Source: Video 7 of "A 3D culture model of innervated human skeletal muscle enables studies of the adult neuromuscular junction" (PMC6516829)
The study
The authors grow human muscle progenitors together with clusters of motor neurons made from human pluripotent stem cells in a fibrin/Geltrex hydrogel anchored at both ends, and test the relation between the two cell types.

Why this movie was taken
To test the tissue's response to glutamate (50 µM), used to stimulate motor neurons, with or without drug pre-treatment. Day 14 of co-culture. Muscle cells carry the calcium sensor GCaMP6 (green, brighter when calcium rises); motor neurons carry GFP (also green, not a calcium signal). White circles outline motor neuron clusters. The caption lists glutamate, BOTOX (1 U/ml, presynaptic blocker) and d-tubocurarine (25 µM, postsynaptic blocker). The last segment is labelled d-tubocurarine then glutamate; the first frame has no label and the full segment order is unsure, so follow printed labels. Widefield epifluorescence; methods give 4X, 12 frames per second, 37°C. No clock or scale bar is seen in the frames checked; playback speed is unsure.

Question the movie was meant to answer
What happens to the green signal and to the position of the tissue around glutamate addition, and does this differ between drug conditions?

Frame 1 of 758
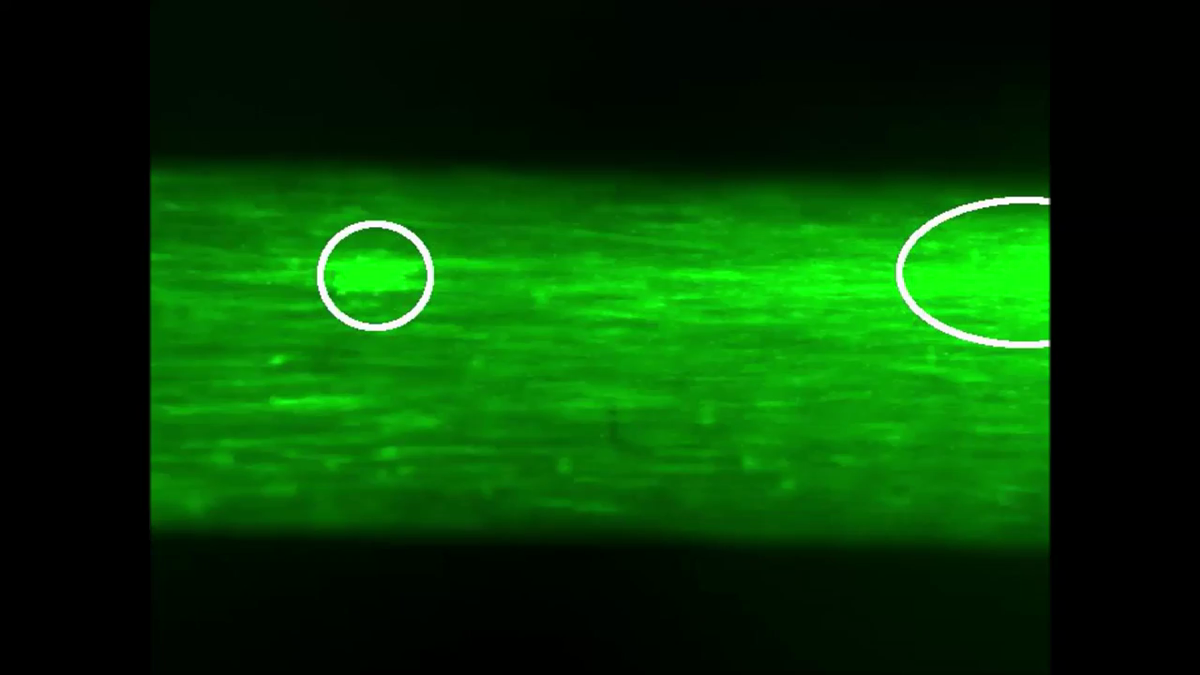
This tissue is a strip of human muscle in which progenitors have fused into long multinucleated myotubes, with clusters of motor neurons embedded among them. Tension between the two anchored ends probably aligned the myotubes, which run parallel as fine streaks along the strip. In a working neuromuscular junction, glutamate excites the motor neuron, its axon terminal releases acetylcholine, and nicotinic receptors depolarise the muscle membrane. The sarcoplasmic reticulum then releases calcium, which brightens GCaMP6 and drives contraction. Glutamate should therefore reach the muscle mainly through the neurons. BOTOX tests this by stopping acetylcholine release, and d-tubocurarine by blocking the receptors, so either should uncouple the muscle if transmission is synaptic.

With no label printed, the tissue is probably at rest before glutamate: most myotubes give a modest, fairly even GCaMP6 signal, with no strip-wide calcium rise evident. A few short segments and rounded cells are brighter, which could reflect higher resting calcium, more sensor or cells nearer focus. The two outlined clusters are brightest, but their constant GFP reports where neurons sit, not whether they fire, and its glow may mask nearby muscle calcium. A single frame cannot exclude spontaneous twitching; this is the reference for later brightness and movement.

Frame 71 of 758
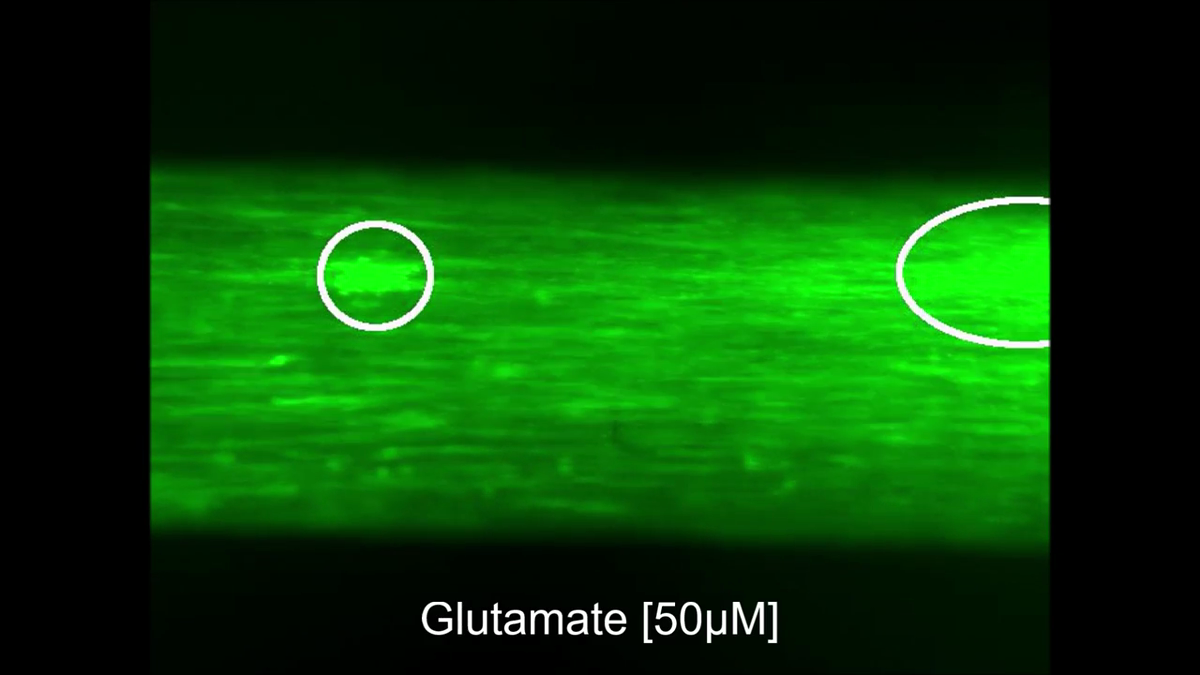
The muscle stays near rest up to the glutamate label, which appears by frame 69, with no strip-wide GCaMP6 surge. Its baseline is not flat, however. Myotubes between the two clusters dim by about 5% over the first 35 to 50 frames, then brighten again from about frame 57, around both clusters and by up to 8% beside the smaller one. Calcium in these fibres is probably fluctuating at a low level, as some motor neurons or myotubes fire spontaneously and the sarcoplasmic reticulum pumps the calcium back, although a slight focus change could contribute.

By the end of the interval, two frames after the label, a few scattered segments are slightly brighter and landmark cells have just begun a barely detectable slide toward the larger cluster. Calcium and movement therefore start at about the time of the label, but both changes are still too small to count as a response to glutamate. They do not yet test whether the neurons can drive the muscle.

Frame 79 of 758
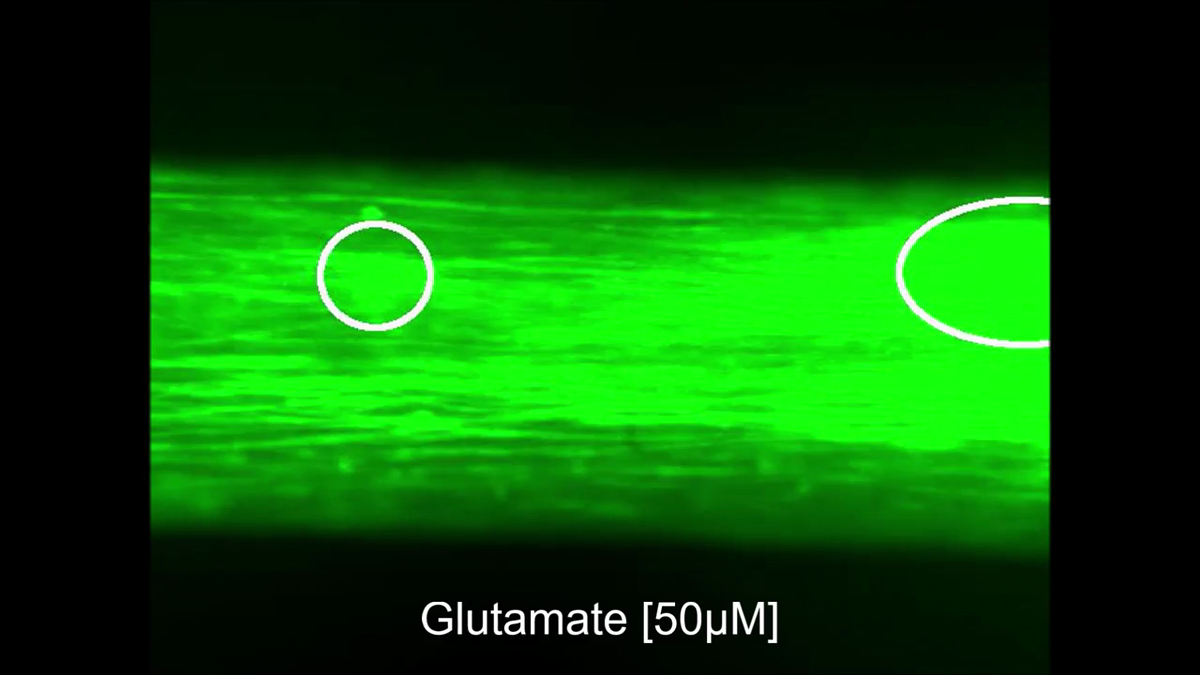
The muscle now responds strongly: calcium floods many myotubes and the tissue contracts. GCaMP6 climbs from about frame 75, earliest and most strongly around the larger motor neuron cluster and soon along fibres reaching past the smaller one. Landmarks slide along the fibre axis toward the larger cluster over the same frames, by about 5% of the strip's width, with no clear lead of movement over calcium. Landmarks nearer the larger cluster move at least as far as those beside the smaller one, so the visible stretch is being pulled along rather than shortening within view. The contraction that pulls it probably lies at or beyond the larger cluster.

The likely sequence is glutamate-driven motor neuron firing, acetylcholine release and near-synchronous muscle excitation. The bias toward the larger cluster fits, but direct chemical or mechanical effects of the addition remain possible until the drug segments. Myotubes along the edge farthest from the clusters brighten little yet move too, so active neighbours probably drag them; they may lack innervation. The fuller glow inside the circles probably comes from overlapping muscle, and saturation hides the true peak.

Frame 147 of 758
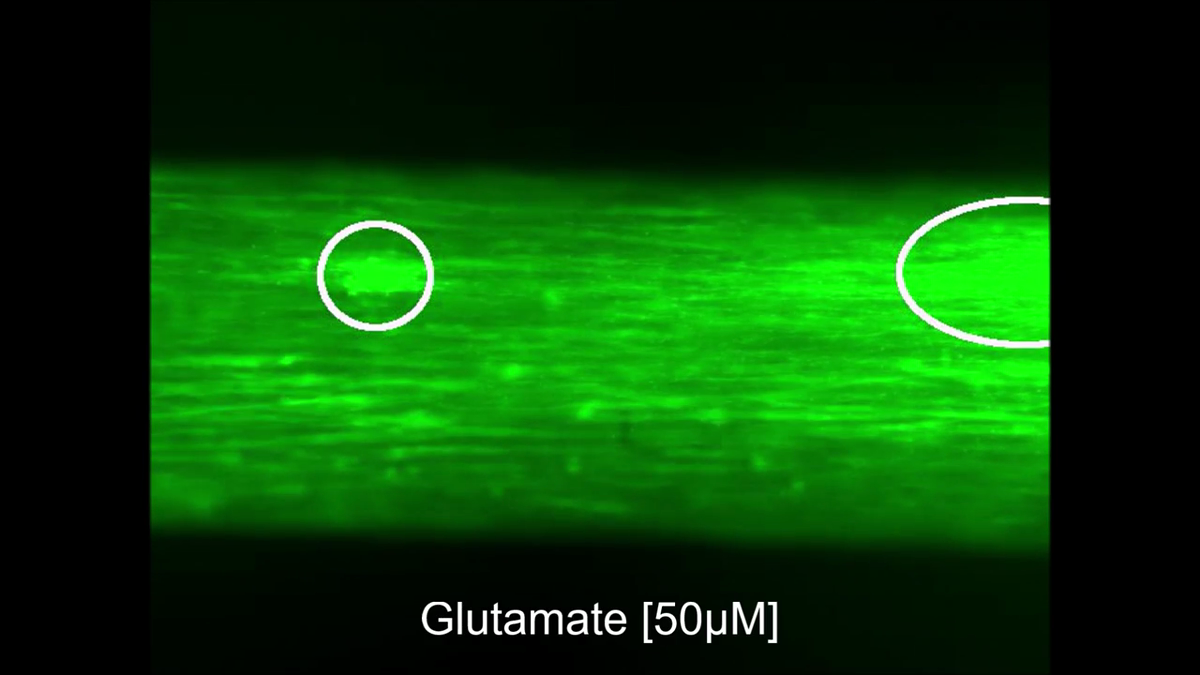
The muscle passes its peak and begins to recover. GCaMP6 climbs slightly to about frame 87, then falls steadily with no second strip-wide surge, as excitation probably stops and the sarcoplasmic reticulum pumps calcium back in. The strip keeps sliding toward the larger cluster until about frames 91 to 95, just after calcium peaks, and then reverses. If glutamate is still present, the drive may have faded through receptor desensitisation, depolarisation block or acetylcholine depletion, which these frames cannot separate.

Myotubes around the smaller cluster dim first, while those beside the larger cluster stay bright longest and keep about a third of their rise at the end. This fits stronger or longer drive there, though saturation may hide their early decline. Movement recovers later than calcium: by the last frame most of the GCaMP6 rise has gone, but landmarks still hold nearly half of their slide. Force therefore outlasts the calcium signal, as expected while cross-bridges detach and the passive tissue recoils. The smaller cluster regains its compact GFP outline, supporting the idea that overlapping muscle had filled its circle. Whether the neurons caused the response still awaits the blockers.

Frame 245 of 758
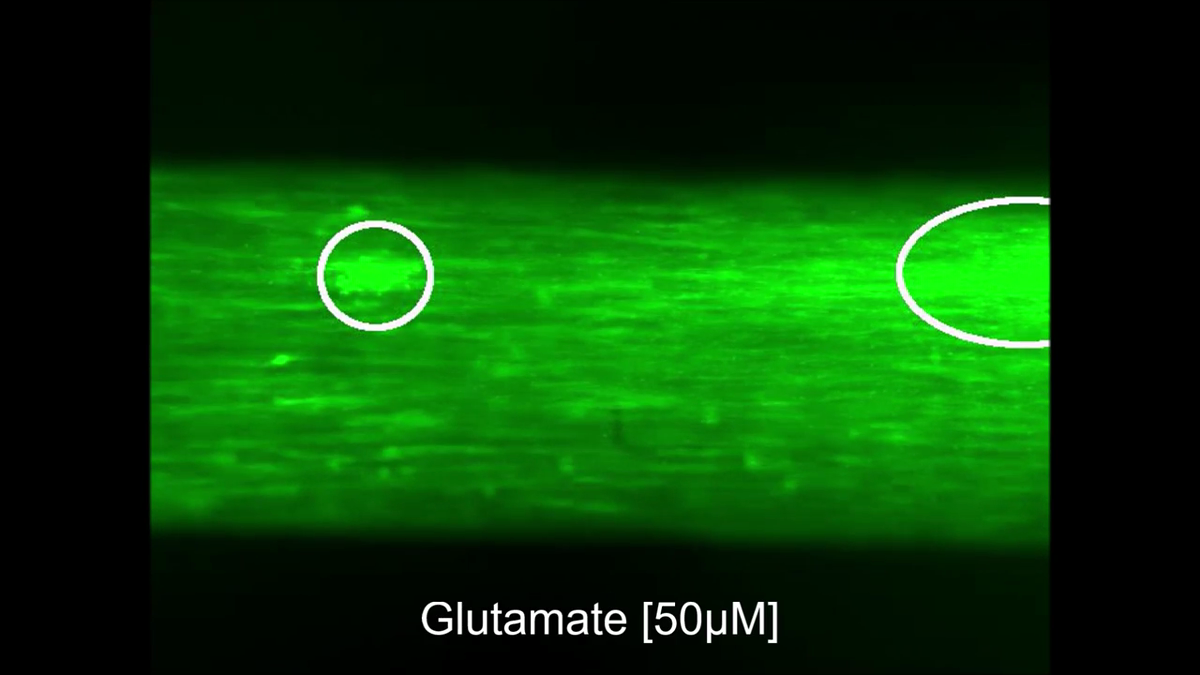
The muscle finishes its recovery and settles into a quiet state with only scattered, local activity. The myotubes beside the larger cluster, the last to stay bright, lose most of their excess GCaMP6 signal by about frame 180, and the decline then flattens. Landmark cells give back most of the displacement they still held, sliding toward the smaller cluster mainly before frame 200, and keep roughly a tenth to a sixth of their full excursion at the end. The tissue thus relaxes along a slow tail that trails calcium clearance by the sarcoplasmic reticulum.

Near frame 229 fibres between the clusters brighten by a few percent, mainly near the larger one, and a compact cell just outside the smaller cluster lights up, then dims by the last frame. That spot had also been bright during the surge, so the cell seems able to respond more than once. No matching slide along the fibres is visible. These are probably spontaneous calcium events or weak residual drive in a few cells, although a slight focus change could add to the fibre brightening.

The glutamate label remains, yet no second strip-wide surge follows. If glutamate is still present, the response is transient, but these frames cannot tell whether neurons or muscle stopped responding.

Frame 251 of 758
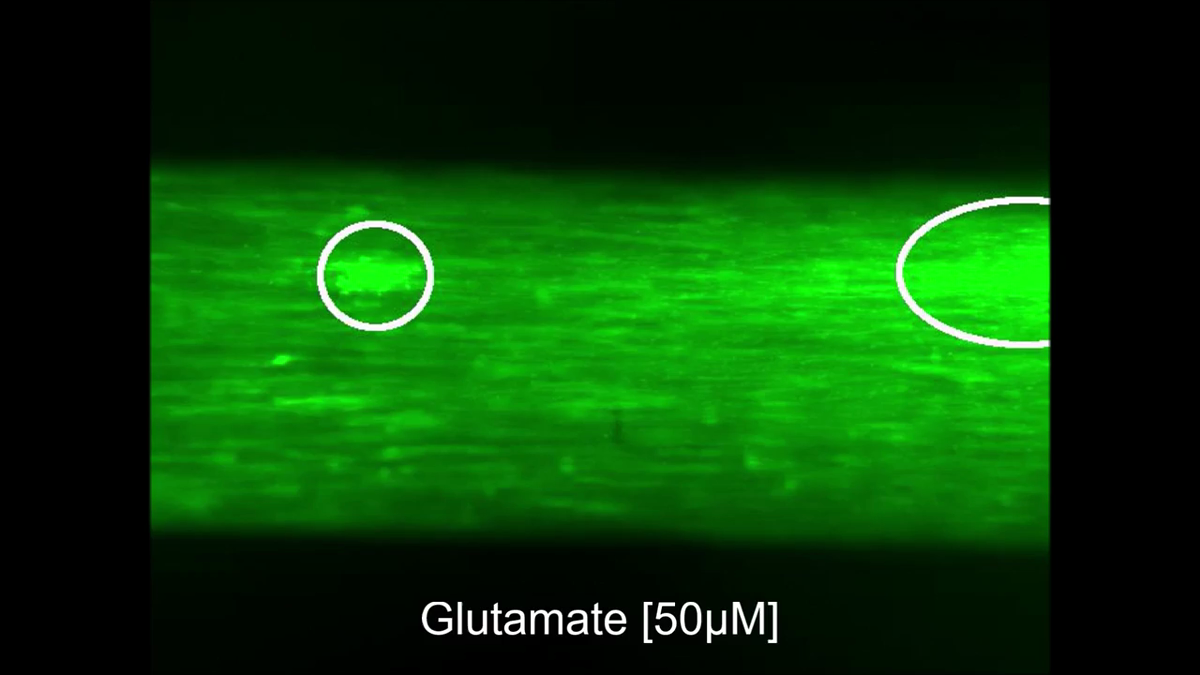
The muscle stays in its quiet, relaxed state, with no new strip-wide calcium rise or contraction. The landmark cells and both neuron clusters hold their positions along the fibre axis. Myotubes beside the larger cluster dim very slightly, while a few fibres deeper between the clusters look marginally brighter, but these differences are too small to separate from frame-to-frame variation. They do not show a new round of muscle excitation.

With so few frames, this mainly confirms that the tissue is still near baseline under the glutamate label. If glutamate remains in the bath, its continued presence is not re-triggering the muscle as a whole. The neurons could still be firing weakly without visible effect, because their GFP does not report activity.

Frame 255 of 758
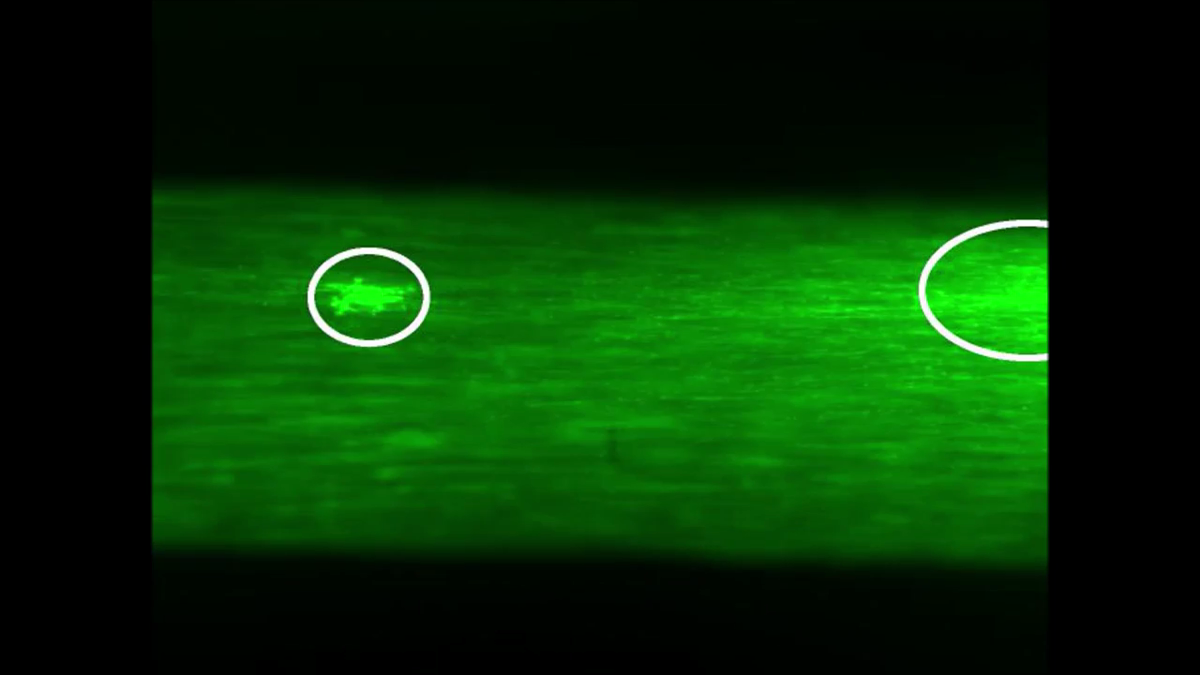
The movie has cut to a new recording, so the muscle did not dim or shift within these few frames. It appears to be the same tissue recorded at another time: the smaller motor neuron cluster keeps its ragged outline, and an oval cell and a small dark mark persist nearby. This tissue can therefore serve as its own control, with differences in response less likely to come from different innervation. Playback order need not be experimental order.

The myotubes look quiet, with no strip-wide GCaMP6 rise, and the compact bright cell and short bright fibre near the smaller cluster no longer stand out. Their calcium may have returned to rest, but both neuron clusters are also less saturated. Because GFP does not report calcium, a change in exposure, bleaching or focus probably explains part of the general dimming, and resting calcium cannot be compared across the cut. No label is printed yet, so a drug pre-treatment is possible but unconfirmed. This is the new baseline.

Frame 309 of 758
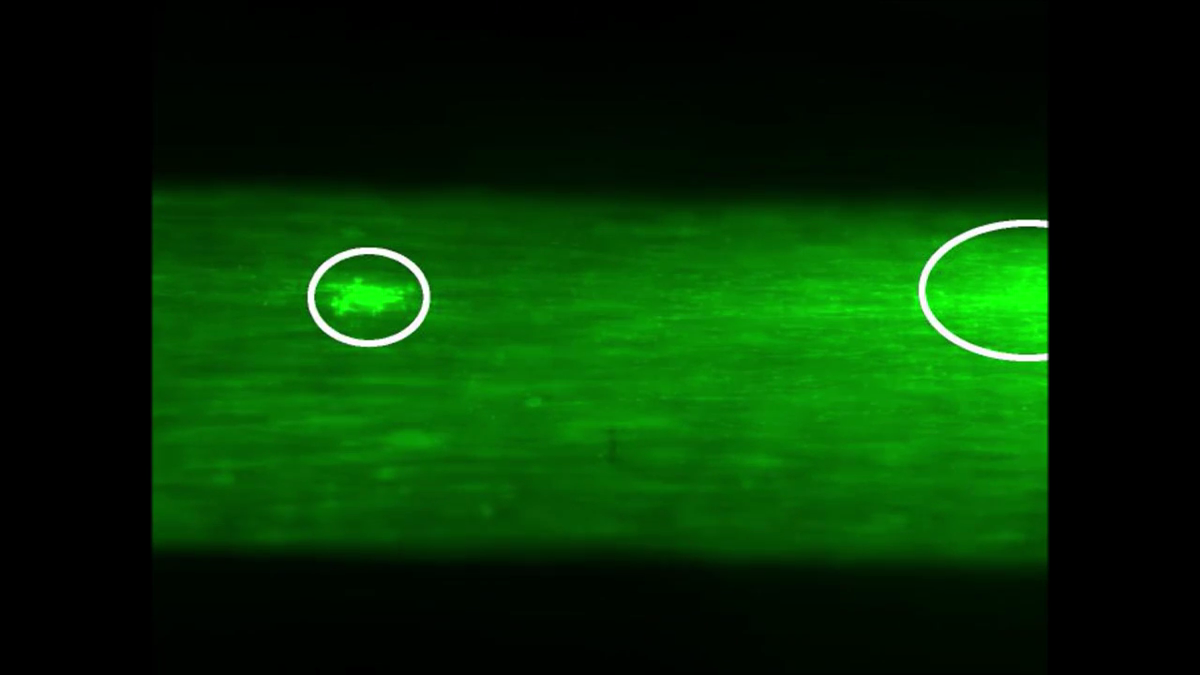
The muscle as a whole stays at rest, with no strip-wide calcium rise and no contraction: most myotubes keep a nearly constant GCaMP6 signal, and both neuron clusters, the oval cell and the dark mark hold their positions. Single cells and short fibre segments are nevertheless active. A segment beside the larger cluster is bright near frame 259 and fades over some 20 frames, a compact cell flashes near frame 281, and several others follow. Each brightens within a few frames and fades more slowly while its neighbours stay steady, which is the time course of a local calcium transient. These cells act independently, so this is probably spontaneous activity and not shared synaptic drive.

Two small rounded cells become distinct by frame 309; one of them had already brightened near frame 295, so they are probably having similar transients. At about the same time the fine myotube streaks soften across the strip and the empty space beside the tissue brightens slightly, which points to an optical change, perhaps from someone starting to add solution. The drug condition remains unknown, and this quiet cannot show whether transmission is blocked, because the tissue was also quiet before glutamate earlier.

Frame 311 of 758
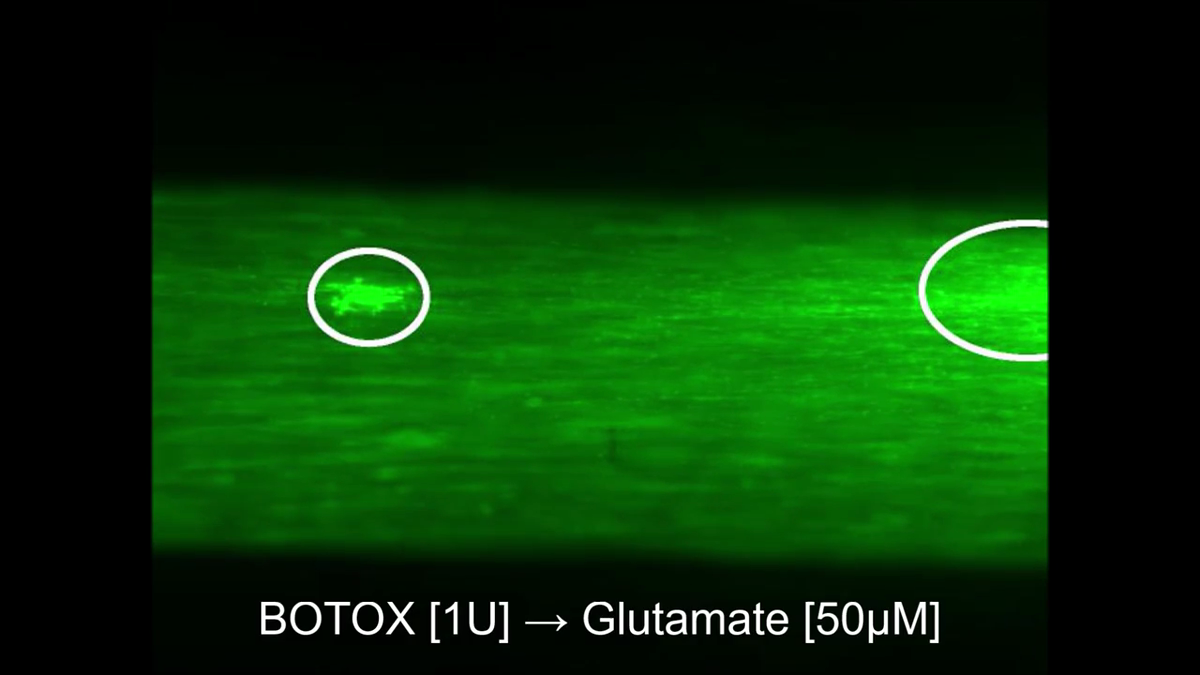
The muscle is still at rest as the label identifies this recording as BOTOX pre-treatment followed by glutamate. GCaMP6 shows no strip-wide rise, and the neuron clusters, tissue edges and dark mark hold their positions, so the myotubes are not contracting. Fibre detail partly returns across the whole strip at once, with no change in its mean brightness, so the softening at frame 309 was an optical or compression effect and is no evidence of calcium release. The two rounded cells stay bright through the change, as expected of cells in the middle of a calcium transient.

BOTOX is known to cleave SNAP-25, which synaptic vesicles need to fuse with the terminal membrane. Glutamate could still make the motor neurons fire, but their terminals should release little acetylcholine. With glutamate alone, calcium climbed within a few frames of the label, so this quiet moment is too early to show a block. The next several frames are the test.

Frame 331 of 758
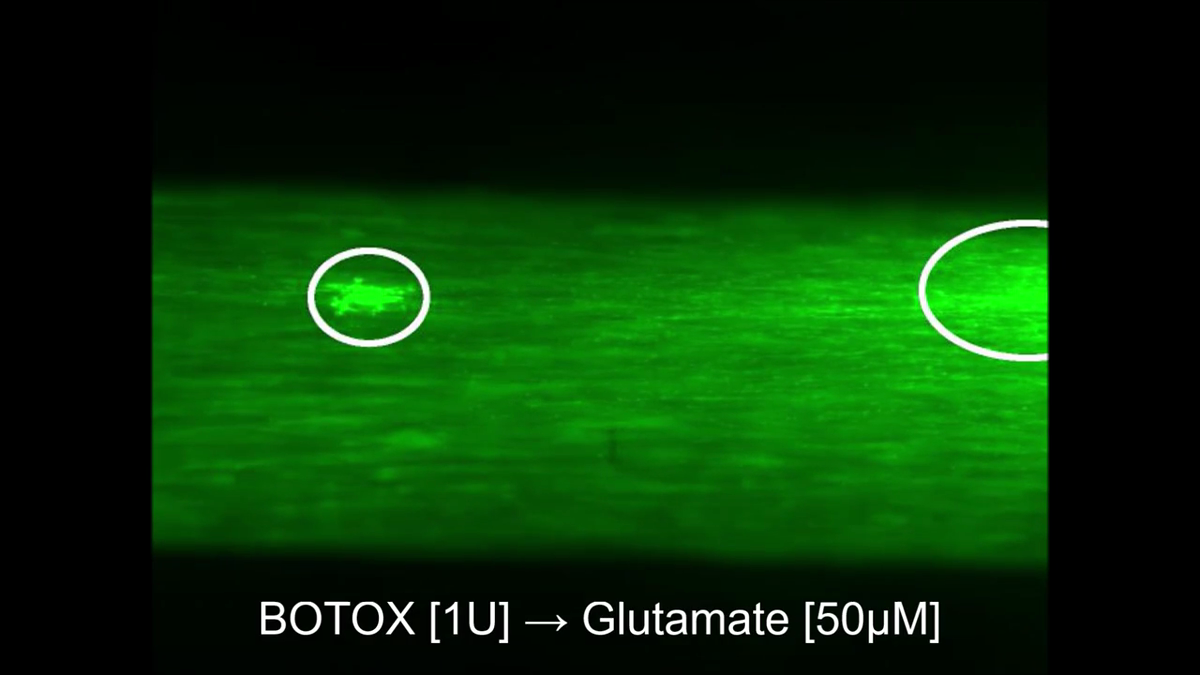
The muscle stays quiet through the window in which it responded to glutamate alone. There, GCaMP6 had climbed and the tissue was sliding within about ten frames of the label; here, 20 frames after it, fibres beside the larger cluster are flat, and both clusters, the dark mark and the tissue edges hold position. If the label marks addition similarly in both recordings, BOTOX is probably preventing acetylcholine release, so any motor neuron firing fails to reach the muscle. This weakens the idea that glutamate, or the disturbance of adding it, excites the myotubes directly.

The silence does not show whether the neurons fired, because their GFP cannot report activity. Slower delivery, or fatigue if this is the same tissue after earlier stimulation, also remains possible, and nothing yet shows that this muscle can still contract. The two small rounded cells fade gradually, mostly by about frame 325, while fibre detail sharpens, so their calcium is probably falling back to rest. A short fibre segment beside the larger cluster also has a brief transient near frame 318. None of these spreads to the myotubes around it.

